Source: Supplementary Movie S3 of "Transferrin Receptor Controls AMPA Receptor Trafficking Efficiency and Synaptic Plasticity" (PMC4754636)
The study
The authors delete the transferrin receptor (TFR) in mouse neural progenitors (TFR flox/flox; Nestin-cre) and compare knockout with wild-type brains and cultured hippocampal neurons, asking what TFR does in neurons besides carrying iron.

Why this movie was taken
To follow AMPA-type glutamate receptors in live neurons. Neurons cultured 12 days (the figure legend does not give an age) were transfected for 24 h with GluR1 or GluR2 carrying super ecliptic pHluorin (SEP) on the extracellular end. SEP fluoresces at about pH 7.4, as at the cell surface, and is dark in acidic endosomes (below pH 6). The signal is shown in black and white. Four panels: wild type (wt) top, knockout (ko) bottom; SEP-GluR1 left, SEP-GluR2 right. Each panel shows a different neuron. Neurons were imaged for 5 min, perfused with 20 µM NMDA for 5 min, then washed with normal buffer. The printed clock runs from 0 to 60 min; scale bars 20 µm.

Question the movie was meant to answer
Does the SEP-GluR1 or SEP-GluR2 signal change during and after NMDA perfusion, when and by how much, and do wild-type and knockout neurons differ?

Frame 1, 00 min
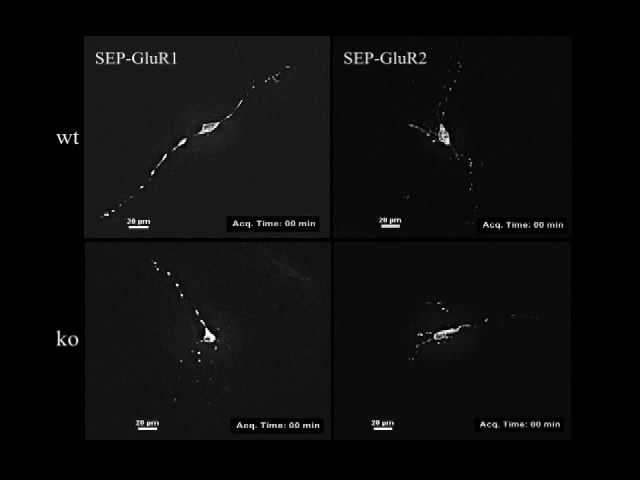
These hippocampal neurons are at rest, before NMDA, and each already displays AMPA receptors along its processes. SEP-GluR1 or SEP-GluR2 appears as separate puncta strung along the dendrites, probably synaptic or other surface clusters, although without a synaptic marker or an acid quench they can't be assigned. The somata are brightest, and the wild-type SEP-GluR2 soma looks mottled; some of that signal is probably newly made receptor in the near-neutral endoplasmic reticulum, so the dendritic puncta are the better guide to surface receptor.

In other work, AMPA receptors cycle continually between plasma membrane and endosomes. NMDA lets calcium in through NMDA receptors, activating phosphatases such as calcineurin and driving clathrin- and dynamin-dependent endocytosis, as in chemical long-term depression. Internalized SEP goes dark as endosomes acidify, and signal returns if receptors recycle to the surface. NMDA can also acidify neurons, so dimming alone would not prove endocytosis.

TFR is the classic cargo of this recycling route; the experiment asks whether its loss alters receptor removal or return. Both knockout neurons already carry dendritic puncta, so TFR is not strictly required for receptors to reach the processes. Shape and expression differ between these single cells, so each must be compared with its own baseline.

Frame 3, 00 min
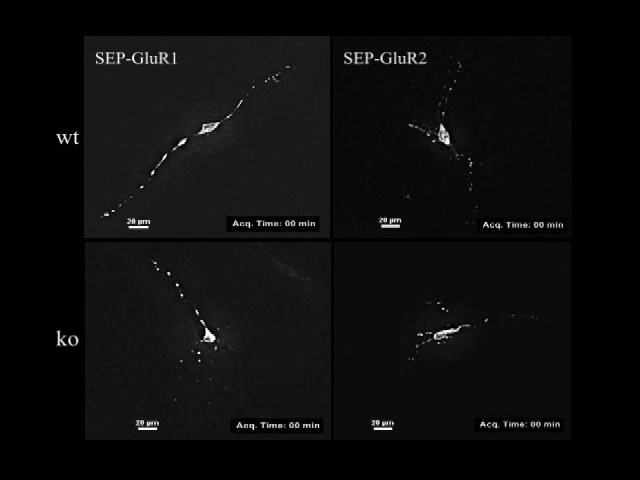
All four neurons are still in their resting state before NMDA, and their AMPA receptors have not visibly redistributed. The same SEP-GluR1 and SEP-GluR2 puncta sit at the same places along the dendrites in wild type and knockout. The faint puncta and the mottled wild-type SEP-GluR2 soma look slightly brighter than in the very first image, but all four panels and their backgrounds step up together, so this is the recording settling and should not be read as receptor insertion.

The clock still reads 0 min, so this stability says little about receptor turnover. Even if receptors were cycling, balanced insertion and removal would leave the total SEP signal steady, and exchange within a cluster would be invisible without bleaching or an acid quench. These puncta therefore serve as each neuron's own starting reference. Whether the baseline drifts, and whether losing TFR affects it, has to be judged over the remaining minutes before NMDA.

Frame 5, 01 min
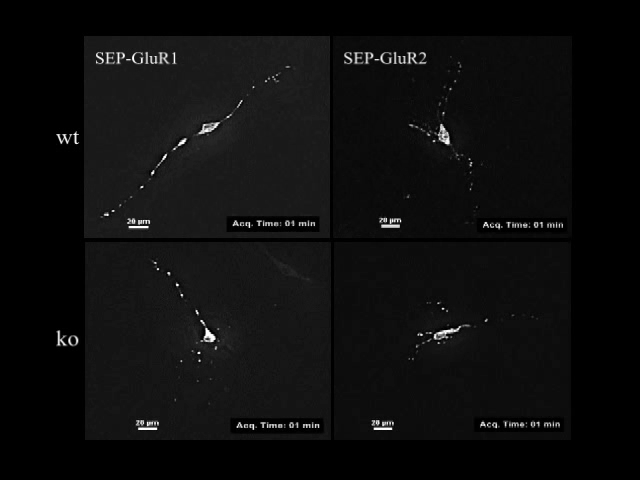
All four neurons remain at rest one minute into the pre-NMDA baseline, and none visibly gains or loses AMPA receptor signal. In wild type and knockout alike, the SEP-GluR1 and SEP-GluR2 puncta keep their places and approximate brightness along the dendrites. The faintest ones, such as those around the knockout SEP-GluR1 soma, vary only within the flicker.

Puncta that stay put for a minute are more likely anchored clusters than fast-moving transport vesicles. In other work, scaffolds such as PSD-95 hold AMPA receptors at synapses through auxiliary subunits, while single receptors diffuse in and out within seconds, so a stable cluster need not contain the same molecules. Constitutive recycling usually takes many minutes, so one minute is too short to expose a modest imbalance caused by losing TFR. The brightest puncta and somata may also be saturated, which could hide small changes in receptor number.

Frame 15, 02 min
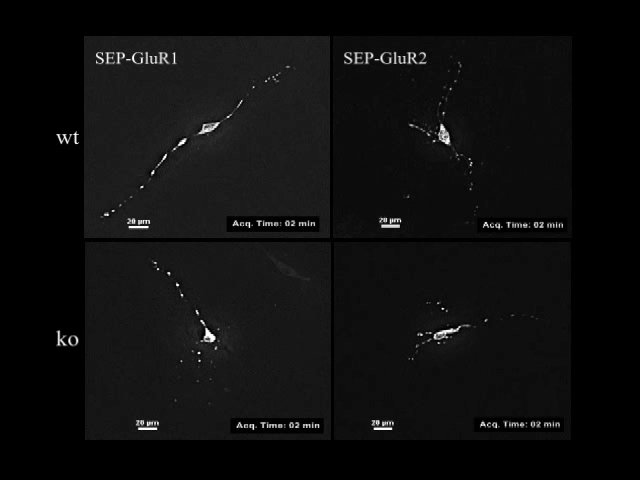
All four neurons are still at rest, and two minutes into the baseline none shows a net change in AMPA receptor signal. SEP-GluR1 and SEP-GluR2 puncta hold their positions and approximate brightness in wild type and knockout, so any imbalance between receptor insertion and removal, or any bleaching, is still too small to see. Losing TFR has therefore not caused a visible short-term drain of receptors at rest, though a slow loss or a lower steady level would escape this comparison.

The dendrites also keep their shape. The elongated bright swellings beside the wild-type SEP-GluR1 soma were there from the start and have not grown, so they are part of this cell's resting form. That matters because, in other work, strong NMDA receptor activation can make dendrites swell into beads as ions and water enter, which could redistribute SEP signal without any receptor trafficking.

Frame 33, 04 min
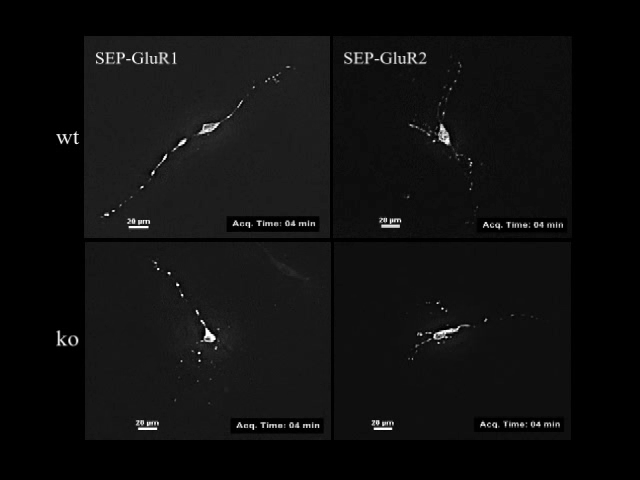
All four neurons stay at rest through the fourth minute, and neither genotype shows a net gain or loss of AMPA receptor signal. SEP-GluR1 and SEP-GluR2 puncta remain in the same positions along the dendrites, and the slight dimming of some faint ones, including the outer puncta of the wild-type SEP-GluR2 neuron, is no larger than the flicker. The somata and the swellings beside the wild-type SEP-GluR1 soma also keep their form.

This nearly completes the baseline, which is about as long as the coming NMDA perfusion. Within what can be seen by eye, receptor delivery and removal are balanced, bleaching is minor and the cells are not swelling. A clear change during NMDA would therefore be hard to blame on pre-existing drift, though it could still reflect endocytosis, acidification or altered cell shape. The knockout neurons' steadiness shows only that losing TFR causes no obvious imbalance at rest; it does not test their response to strong receptor removal.

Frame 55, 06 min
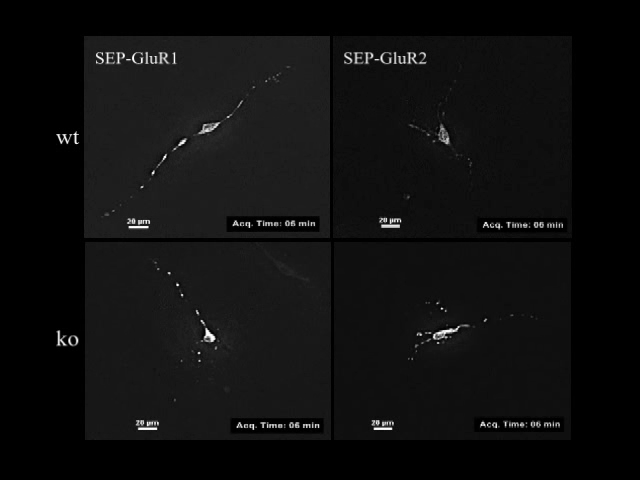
Three of the four neurons have begun to respond to NMDA, about a minute after perfusion was due to start, with wild-type GluR2 signal falling most. The wild-type SEP-GluR2 neuron stays near baseline through most of minute 5, then dims abruptly as minute 6 begins: its soma drops to a little over half of baseline and its dendrites to about a third, with the faintest distal puncta lost. SEP-GluR1 fades more modestly, and equally in the two genotypes: somata lose about a fifth to a quarter and dendrites about a quarter to a third, the faint outlying puncta going first. The saturated knockout soma shows less of this. Only knockout SEP-GluR2 does not respond.

Calcium-triggered endocytosis could be removing receptors from soma and dendrites alike. Acidification probably contributes to so fast a drop: in other work, NMDA lowers intracellular pH, which could quench SEP on receptors held in near-neutral compartments such as the endoplasmic reticulum without moving them. GluR1 removal starts normally without TFR in this cell, so the silence of knockout SEP-GluR2 could mean slower internalization of that subunit, but also late NMDA arrival or cell-to-cell variation.

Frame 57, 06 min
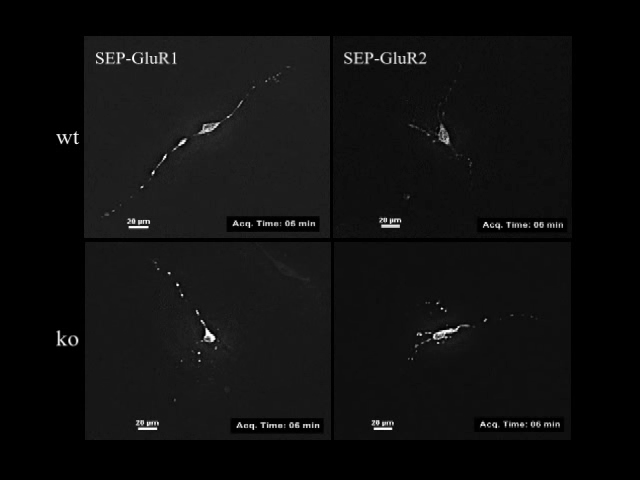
All four neurons remain in the early NMDA response, with no further loss or recovery of AMPA receptor signal visible. Wild-type SEP-GluR2 stays low in the soma and outer dendrites, wild-type SEP-GluR1 remains modestly reduced, and both knockout neurons keep their bright dendritic puncta. The slight further softening of the wild-type SEP-GluR2 soma, and of the faint cell near the knockout SEP-GluR1 neuron, is within compression flicker.

The clock still reads 6 min, and these frames may repeat a single acquisition, so this is not evidence that the response has reached a plateau. It also cannot separate endocytosis from acidification or a focus shift. The rest of the perfusion and the washout should be more telling: in other work, signal lost to acidification tends to return as pH recovers, whereas internalized receptors must be recycled to the surface.

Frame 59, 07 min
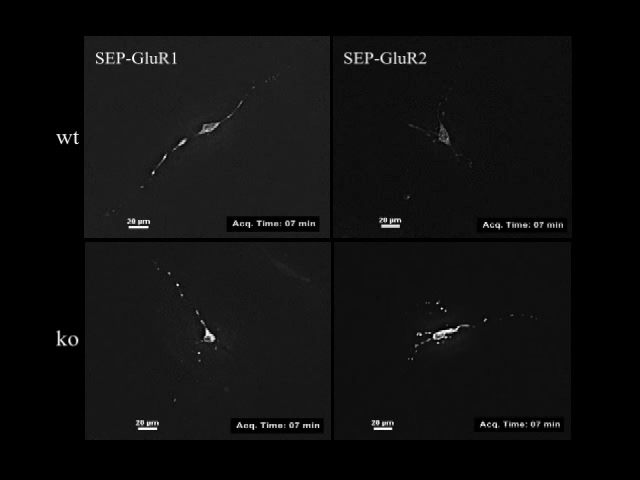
The NMDA response deepens between minutes 6 and 7, and three of the four neurons lose more AMPA receptor signal. Wild-type SEP-GluR2 dims throughout the soma and all its dendrites, to about a third and a fifth of baseline. Wild-type SEP-GluR1 now fades clearly everywhere: its soma and the bright swellings beside it fall together to about 60%, and its outermost puncta to a quarter or less. Knockout SEP-GluR1 keeps pace, its soma at about 50-70% and its main dendrite at about 45%, so losing TFR neither abolishes nor visibly slows this loss. Only knockout SEP-GluR2 stays at baseline.

An isolated spot beside the wild-type SEP-GluR2 neuron, and an isolated punctum far below the knockout SEP-GluR1 soma, do not dim, which argues against a general loss of illumination. A faint neighbouring cell in the knockout SEP-GluR1 field does fade, so it may be responding to NMDA as well. Soma and dendrites falling together, with puncta fading in place, fits acidification plus endocytosis, whose shares can't be separated here. Knockout SEP-GluR2 is steady even in unsaturated pixels and dim distal puncta, so saturation does not explain it; late NMDA arrival or poor responsiveness in that one cell could, as could slower GluR2 removal.

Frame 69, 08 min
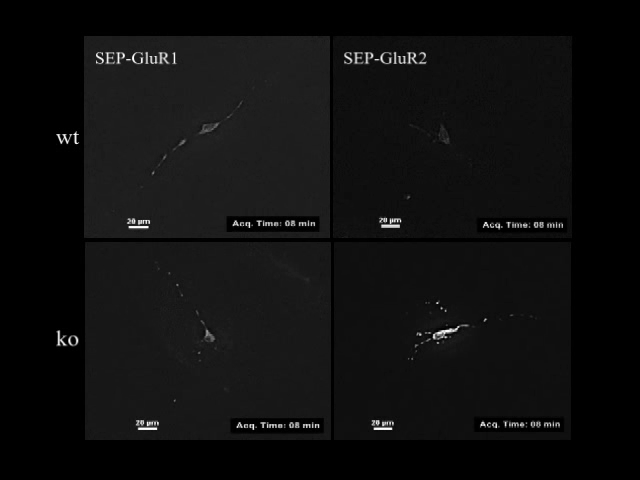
The NMDA response drives GluR1 signal down steeply in both genotypes. Wild-type SEP-GluR1 loses most remaining distal puncta, and its soma and bright swellings fall to about a quarter of baseline without enlarging, so there is still no sign of beading. Knockout SEP-GluR1 drops in parallel, soma and dendritic puncta alike, to about 20-27%. Both GluR1 neurons passed half of baseline at about minute 7, so the loss is neither blocked nor visibly delayed in this neuron without TFR. Wild-type SEP-GluR2 sinks further, to a faint soma and one visible dendrite.

Signal fades in place throughout soma and dendrites, still consistent with endocytosis plus acidification. In other work, NMDA at this concentration also quenched pHluorin-GluA2 in soma and dendrites together, and dynamin inhibitors blocked the response (PMC4973260), so somatic dimming alone does not point to pH. Knockout SEP-GluR2 only now slips, by under a tenth in its soma and near dendrites, a loss barely outside the flicker. TFR loss would not obviously prevent acidification, so its long silence suggests that NMDA reached or activated this neuron late, rather than that it specifically retains GluR2.

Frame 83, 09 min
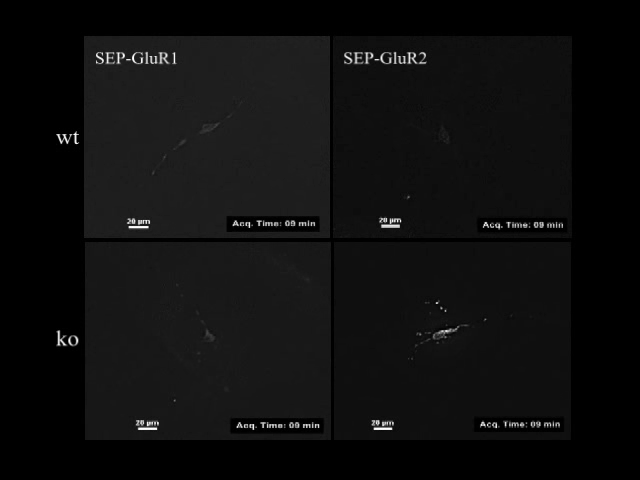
The NMDA response has now reached all four neurons, including knockout SEP-GluR2, which loses AMPA receptor signal about two minutes after its wild-type counterpart. From minute 8 to 9 its soma and dendrites fall from about 90% to about half, its distal dendritic string to a quarter, and the soma dims enough to show a darker centre. Soma, distal string and the puncta flanking the soma all decline; only a short row of bright puncta lying apart from the soma does not, so those may not belong to responsive membrane. This neuron can therefore respond to NMDA, but late.

Knockout SEP-GluR1 falls to a faint soma and a few puncta, wild-type SEP-GluR1 to a dim outline, both at about a tenth of baseline, and wild-type SEP-GluR2 to a barely visible soma. TFR is therefore not required for the loss of either signal. The delay is confined to knockout GluR2; it could mean slower endocytosis of that subunit, but late NMDA arrival or a different starting receptor load is also possible. Somata and dendrites still fade in place, so acidification probably contributes alongside endocytosis; signal return after washout will be a more informative test.

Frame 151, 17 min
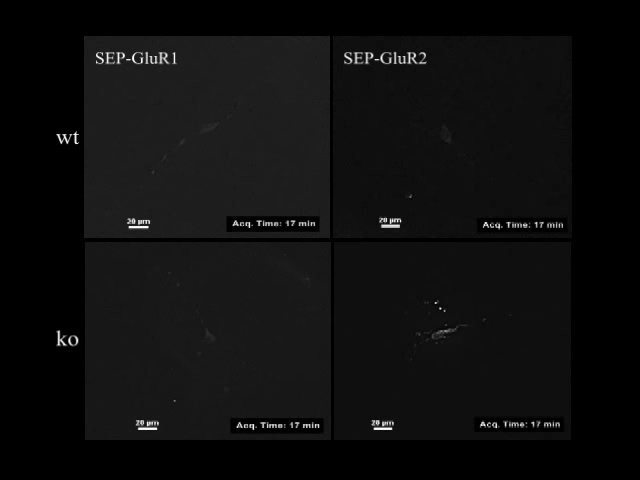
All four neurons pass through their lowest AMPA receptor signal and just begin to recover. Washout was due at minute 10, yet SEP-GluR1 and SEP-GluR2 keep fading until about minutes 11-14. Both GluR1 neurons and wild-type SEP-GluR2 are then almost lost, at a few percent of baseline, and the knockout SEP-GluR2 soma is at about 17%. The lag probably combines slow solution exchange with calcium and acid loads that outlast NMDA. By minute 17 the wild-type SEP-GluR2 soma is faintly visible again, a few distal puncta and a dendrite re-emerge in knockout SEP-GluR1, wild-type SEP-GluR1 brightens slightly, and the knockout SEP-GluR2 soma reaches about a quarter; all remain far below baseline.

So small a return, shared by somata and dendrites, fits pH beginning to recover, with receptor recycling possibly adding to it. Recovery starts within a few minutes in both genotypes, so losing TFR does not visibly prevent it.

Knockout SEP-GluR2 still keeps the most signal. Its row of bright puncta apart from the soma does not dim although it is below saturation, so it probably lies outside responsive membrane and is no evidence of retained GluR2; the responsive dendrites beside it fall to about a tenth.

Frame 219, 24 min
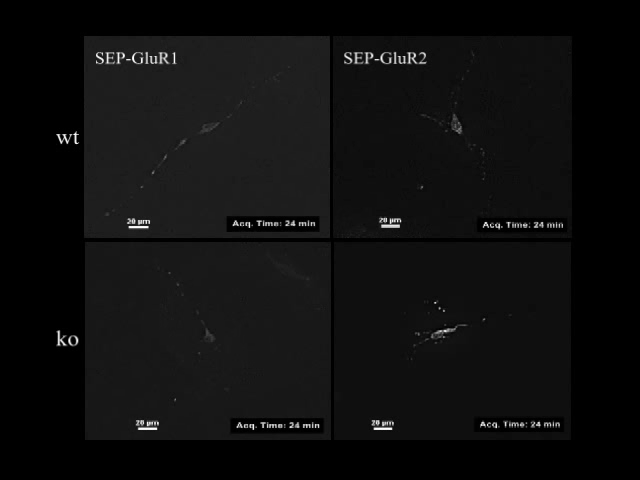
All four neurons now regain AMPA receptor signal, and GluR2 leads in both genotypes. The wild-type SEP-GluR2 soma climbs from about 6% to 26% of baseline, puncta re-emerge in two dendrites by minute 19, and by minute 24 three dendrites are beaded again and the soma is mottled as at baseline. Knockout SEP-GluR2 gains just as much, its soma rising from about 25% to 46% and its near dendrites with it. GluR1 returns more slowly and almost equally in the two genotypes: wild type to about 13-15% in soma, swellings and distal puncta, knockout to about 10%, mainly in one dendrite and a grey soma.

Puncta reappear along the original dendrites, and the isolated spot beside wild-type SEP-GluR2 does not brighten as that field drifts, so a general rise in illumination is unlikely. The faint cell near knockout SEP-GluR1, which dimmed during NMDA, is already back to about 60%, so one cell in a knockout culture can recover well ahead of its neighbour. Simultaneous return in soma and dendrites fits pH recovery unquenching receptors already there; recycling from endosomes probably adds to it. In other work, nearly all SEP-GluA1 delivery events in dendrites came from TFR-positive recycling endosomes (PMC8419334), so a delay without TFR would be plausible, but the GluR1 difference here is still too small to claim.

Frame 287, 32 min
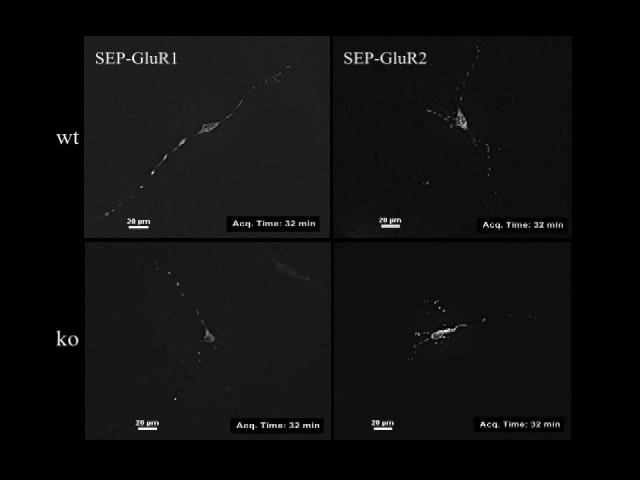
Recovery continues in all four neurons, and in wild type GluR1 now gains as fast as GluR2. Wild-type SEP-GluR1 brightens gradually along the whole cell, its soma from about 13% to 31% of baseline, and the distal puncta at both ends, faint at minute 24, stand out again by minutes 31-32. The wild-type SEP-GluR2 soma rises from about a quarter to 42%, while its dendritic puncta gain little. Knockout SEP-GluR2 climbs in soma, near dendrites and its thin distal string alike, with the soma at about 64%. Knockout SEP-GluR1 doubles but lags, at about 20% in its soma, the puncta along its main dendrite and the few just below the soma.

Soma and dendritic puncta rise nearly in parallel in both GluR1 neurons, so nothing here separates receptors recycling to surface clusters from a continuing pH recovery. The faint cell near knockout SEP-GluR1 is almost back to its starting level, so the slowness belongs to the brighter neuron rather than to its whole field. That neuron's ongoing gain suggests that TFR is not strictly required for return; whether recovery is slower because of TFR loss or because of this single cell remains open.

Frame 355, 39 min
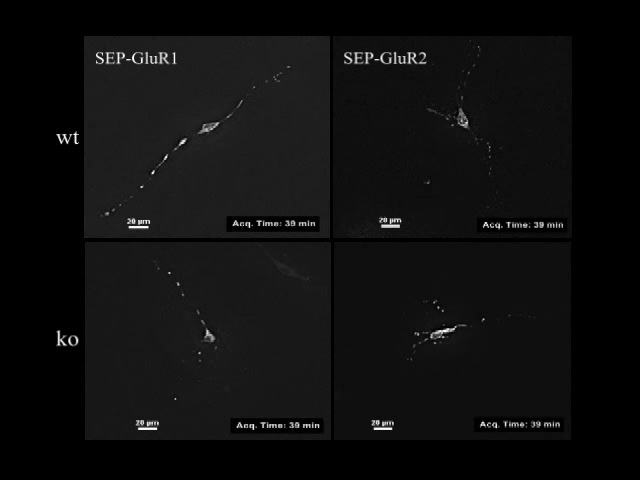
GluR1 keeps recovering in both genotypes, while wild-type GluR2 levels off well short of baseline. Wild-type SEP-GluR1 rises from about 31% to 56% in the soma, with its swellings and distal puncta gaining too. Knockout SEP-GluR1 follows behind, from about 22% to 40% in the soma and about 19% to 31% along the main dendrite, and the puncta just below the soma gain. Wild-type SEP-GluR2 gains almost nothing further, at about 45% in the soma and only a fifth in the dendrites. Knockout SEP-GluR2 still climbs more slowly, to about 75% in the soma, with its thin distal string nearly steady.

Nearly 30 minutes after washout was due, a slow GluR1 gain fits recycling from endosomes better than pH recovery alone, which in other work usually takes minutes. But somata rise along with dendrites, so a lingering acid load or new receptor may contribute. The faint cell near knockout SEP-GluR1 has nearly stopped brightening, arguing against stronger illumination there. Knockout GluR1 is thus slow to return in this cell, but not blocked, without TFR. The low wild-type GluR2 plateau could reflect retained or degraded receptor, or bleaching and focus drift as that field moves.

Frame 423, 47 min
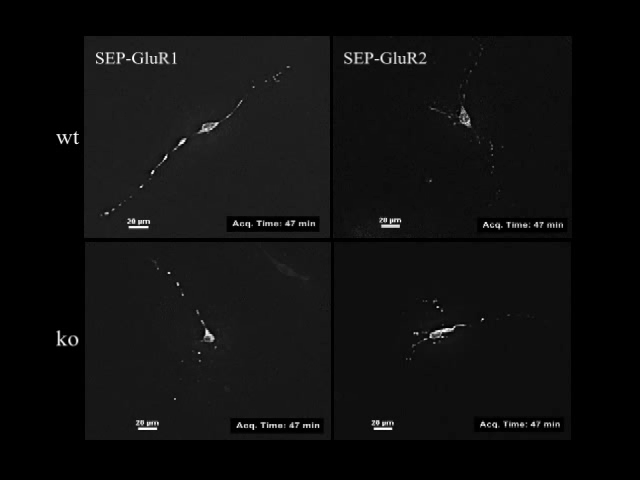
Three of the four neurons slow toward a steady state, while knockout GluR1 is still clearly recovering. Knockout SEP-GluR1 makes the largest gain: its soma rises from about 40% to 59% of baseline, its main dendrite from about 31% to 43%, the puncta just below the soma likewise, and a few faint ones start to reappear. The wild-type SEP-GluR1 soma still climbs, from about 56% to 70%, but its swellings and distal puncta change little, so that cell is nearing its plateau. The longer knockout recovery fits slower receptor return without TFR, but a lingering acid load, newly made receptor or a slow individual cell could produce it too.

GluR2 moves little: the knockout soma edges up to about 80%, and the wild-type soma stays just under half. Some wild-type dendritic puncta brighten, most at the far end of the lower dendrite, while the upper dendrite stays faint; changes this small in a drifting field need not mean renewed receptor traffic. A steady signal probably reflects rebalanced insertion and removal, not an end to receptor cycling.

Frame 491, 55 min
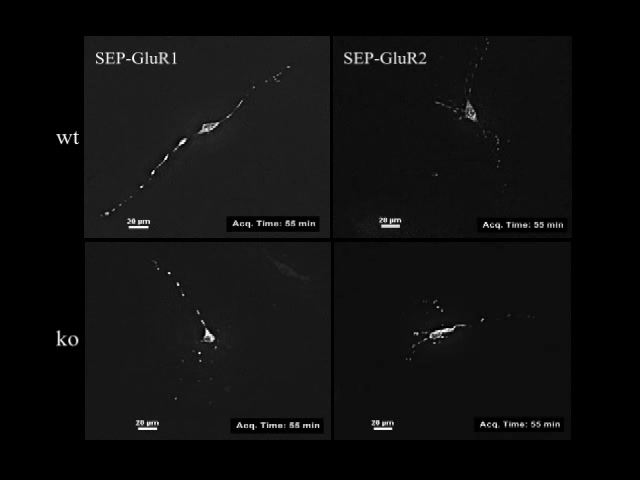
Three of the four neurons now hold a near-steady level of AMPA receptor signal about 45 minutes after washout was due, while knockout SEP-GluR1 is still finishing its recovery. Wild-type SEP-GluR1 keeps the same soma, swellings and distal puncta throughout, at about two thirds to three quarters of baseline, and knockout SEP-GluR2 is also essentially unchanged. In knockout SEP-GluR1 the soma rises from about 59% to 67%, and the main dendrite and the puncta below the soma gain similarly, though at only about half the previous pace. Its lowest isolated punctum dims, but that spot never responded to NMDA and says little about receptors.

Wild-type SEP-GluR2 keeps its mottled soma and main puncta, still under half of baseline. It shifts together with the isolated spot, which is field drift rather than cell movement, and the slight changes in its soma and puncta need not mean receptor traffic.

Insertion and removal have probably rebalanced in the steady cells, and any acid load has largely cleared. Without TFR, GluR1 recovery is late but still approaches a level close to that of the wild-type soma; its dendrites remain lower, and more cells are needed to tell whether that is a genotype effect.

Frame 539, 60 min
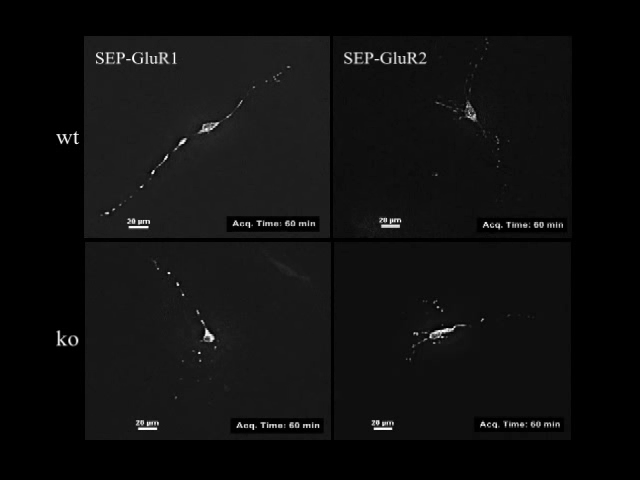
All four neurons end the hour at or close to a plateau of AMPA receptor signal, below where each began. From minute 55 to 60, wild-type SEP-GluR1 and knockout SEP-GluR2 hold their somata and puncta. Knockout SEP-GluR1 has nearly stopped climbing, edging up by only a few percent in soma and main dendrite. A few weak wild-type SEP-GluR2 puncta soften, no more than expected from focus drift or bleaching. The somata finish at about 70% of baseline for GluR1 in both genotypes, 43% for wild-type GluR2 and 86% for knockout GluR2; dendrites end lower, at about 65%, 51%, 28% and 68% for wild-type GluR1, knockout GluR1, wild-type GluR2 and knockout GluR2.

A plateau held this long after washout probably reflects receptor insertion again matching removal at normal pH. Signal has returned to many of the original clusters, so the scaffolds there probably survived NMDA. Over the whole hour, neurons without TFR lost and regained both signals: GluR1 fell on time but returned more slowly, whereas GluR2 fell later and less deeply. Those differences could reflect altered endosomal trafficking, but one cell per condition and no separate pH measurement leave cell variation and acidification as alternatives.

